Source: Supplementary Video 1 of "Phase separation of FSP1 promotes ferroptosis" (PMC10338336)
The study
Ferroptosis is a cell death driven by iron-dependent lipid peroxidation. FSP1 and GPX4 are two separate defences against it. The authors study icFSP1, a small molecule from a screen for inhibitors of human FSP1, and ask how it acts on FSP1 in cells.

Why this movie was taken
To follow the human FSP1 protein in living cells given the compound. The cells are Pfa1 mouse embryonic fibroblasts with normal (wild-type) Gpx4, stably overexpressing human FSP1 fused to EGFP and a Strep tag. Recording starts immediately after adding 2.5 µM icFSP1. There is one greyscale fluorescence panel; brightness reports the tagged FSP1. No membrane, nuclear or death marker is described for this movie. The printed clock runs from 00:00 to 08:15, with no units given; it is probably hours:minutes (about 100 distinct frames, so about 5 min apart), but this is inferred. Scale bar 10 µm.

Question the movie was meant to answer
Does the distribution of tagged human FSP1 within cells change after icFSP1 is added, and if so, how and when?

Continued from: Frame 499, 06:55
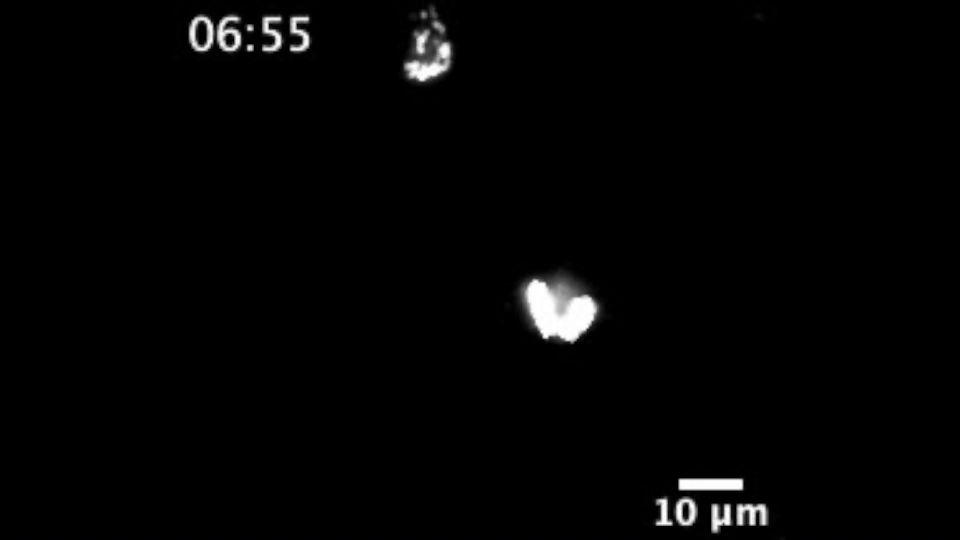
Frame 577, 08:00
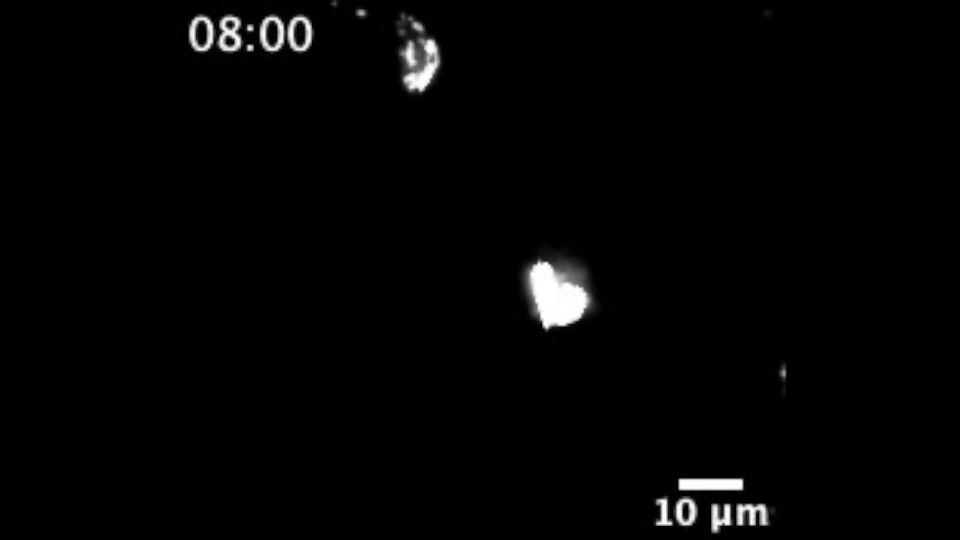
The central fibroblast's FSP1 assembly compacts further as its two arms close against each other. The cleft fills from its base upward, mostly by 07:35, and by 08:00 only a shallow notch near the tips separates them. The assembly narrows from about 11 to 9 µm without getting shorter, and its bright area stays near 59 µm², so this is folding of existing material rather than growth. The right lobe rounds somewhat while the left arm stays straight and rod-like, so any merging is slow, as expected of gel-like or membrane-held clusters. Saturation or tilting could still hide a remaining gap.

The haze now lies beyond the cleft rather than between the arms. It is unlikely to outline the nucleus, which early on was about 20 µm across and poorer in FSP1 than its surroundings. It is more likely residual dispersed FSP1, or clusters above or below focus.

The upper-left cell narrows from about 7 to 6 µm and its outer clusters crowd into a curved band, but its inner rod and small puncta remain distinct. FSP1 spots coming into view at the edges probably belong to other cells. No cell visibly disperses its clusters.

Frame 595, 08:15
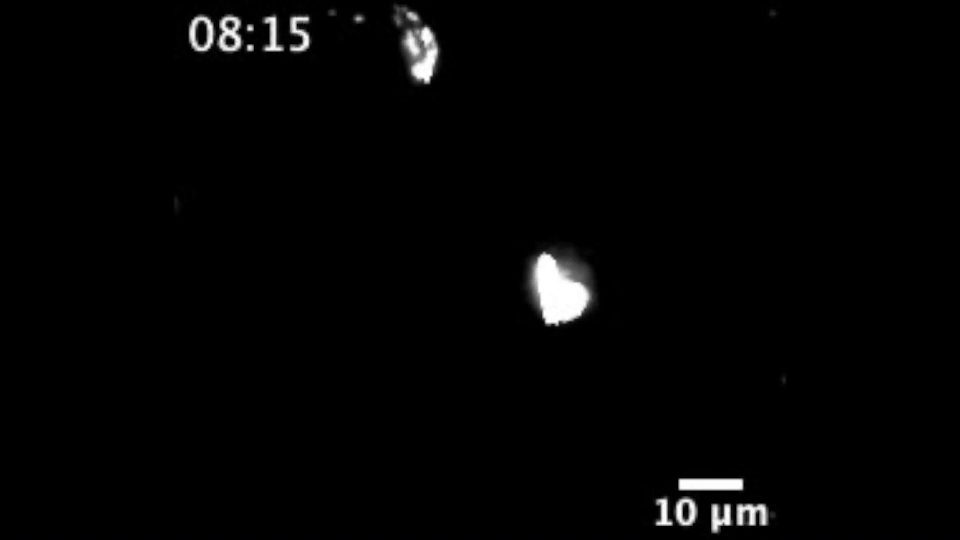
The central fibroblast's two FSP1 lobes keep blending slowly: the shallow notch between them smooths into a sloping shoulder by 08:15, while the left arm still projects as a tapered tip. The assembly stays about 9 by 11 µm and does not round up, which still fits gel-like or membrane-held clusters, though tilt and saturation limit this reading. Haze persists beside it, so some FSP1 may remain dispersed. The upper-left cell's clusters crowd a little more, but its inner rod stays distinct.

Over the whole movie, FSP1 moves from a smooth perinuclear pool to puncta by about 01:00, then to coarse, lasting clusters that do not disperse while icFSP1 is presumably present. This answers the movie's question: FSP1's distribution changes, gradually and unevenly between cells. This movie alone has no untreated control, but in companion recordings of the same kind of cells FSP1 is smooth before the compound, clusters after it and disperses again once it is washed out, so icFSP1 is very likely the cause. Lost FSP1 activity is not measured, and no cell visibly bursts, as might be expected with GPX4 intact.

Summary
FSP1 normally protects membranes from lipid peroxidation by reducing ubiquinone and vitamin K, so where it sits matters. At 00:00 the tagged protein is smooth to finely mottled in the cytoplasm, richest beside the nucleus (probably over Golgi and ER) and low within it. Fine puncta begin to appear at about 00:35 to 00:50 and are convincing by 01:00 to 01:15. By 01:45 the central fibroblast holds a band of separate, mostly round puncta. FSP1 is probably self-associating: the perinuclear region shrinks as it brightens, its total hardly changing from 00:50 to 01:15.

From about 02:30 the clusters coarsen by joining. By 03:55 they form a lobed crescent and two outlying bodies; these join each other by 04:05 and meet the crescent lastingly by 05:20. Bright area grows from about 26 µm² at 03:10 to nearly 60 µm² at 05:20 and then levels off, so later change is mainly rearrangement. The U folds inward into a compact assembly by 08:15 and never rounds up, which favours gel-like or membrane-held material. The upper-left cell keeps distinct rods and puncta. No followed cell visibly disperses its clusters or bursts.

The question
Yes, FSP1's distribution changes. It moves from a smooth perinuclear pool (00:00) to puncta (tentative at 00:50, clear by 01:15 and 01:45), then to coarse, lasting clusters (03:55, 06:05, 08:15). The movie answers whether and when clearly for the central and upper-left cells, although the clock units are inferred. It answers how only partly: joining is visible, but recruitment from the wider diffuse pool is inferred. The background falls to black by about 01:40, so dim FSP1 and cell outlines are lost from view and neither depletion nor cell contraction can be judged. This movie has no untreated control, but companion recordings show smooth FSP1 before icFSP1, clusters within about 5 to 15 clock minutes of adding it, and none 15 minutes into washout. The compound is therefore very likely the cause, with an onset that varies between experiments. Enzyme activity and lipid peroxidation are not measured.

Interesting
First, joined clusters keep elongated shapes for hours, if the clock is hours:minutes. Companion FRAP recordings fit hardening with time: bleached clusters regained about half their signal after 120 min of icFSP1, but almost none after 240 min, in one cell each. Yet washout dissolves 4-hour clusters, so they are not irreversible aggregates. I am fairly confident they start exchangeable and become gel-like; membranes or vesicles could still hold them. FRAP across many cells and ages, with membrane markers and unsaturated imaging, would test this.

Second, clusters gather beside the nucleus and collapse to one side. Cells in companion recordings stay spread while this happens, so contraction of the whole cell is not needed. Microtubule transport could collect them, as it does in known aggresomes, whose perinuclear assembly and movement require microtubules [PMC1090566]. Confidence is low; nuclear, microtubule and vimentin markers with nocodazole or dynein inhibition would test it.

Third, cells respond unevenly: the once-rounded right-hand neighbour, which began with roughly half the central cell's signal, spreads without clear puncta, while brighter cells cluster strongly. Dim cells in a companion recording also cluster late or not at all. This could mean a threshold FSP1 concentration, as phase separation predicts, or weak detection. Confidence is low to moderate. Titrating expression, imaging many cells with fixed display settings and examining endogenous FSP1 would test it.

Fourth, survival here fits GPX4 as a backup. In a companion recording, Gpx4-knockout cells given 10 µM icFSP1 swell and balloon by about 03:00 to 04:00. The dose and tag differ, so matched conditions with a lipid-peroxidation reporter and a ferroptosis blocker are needed.

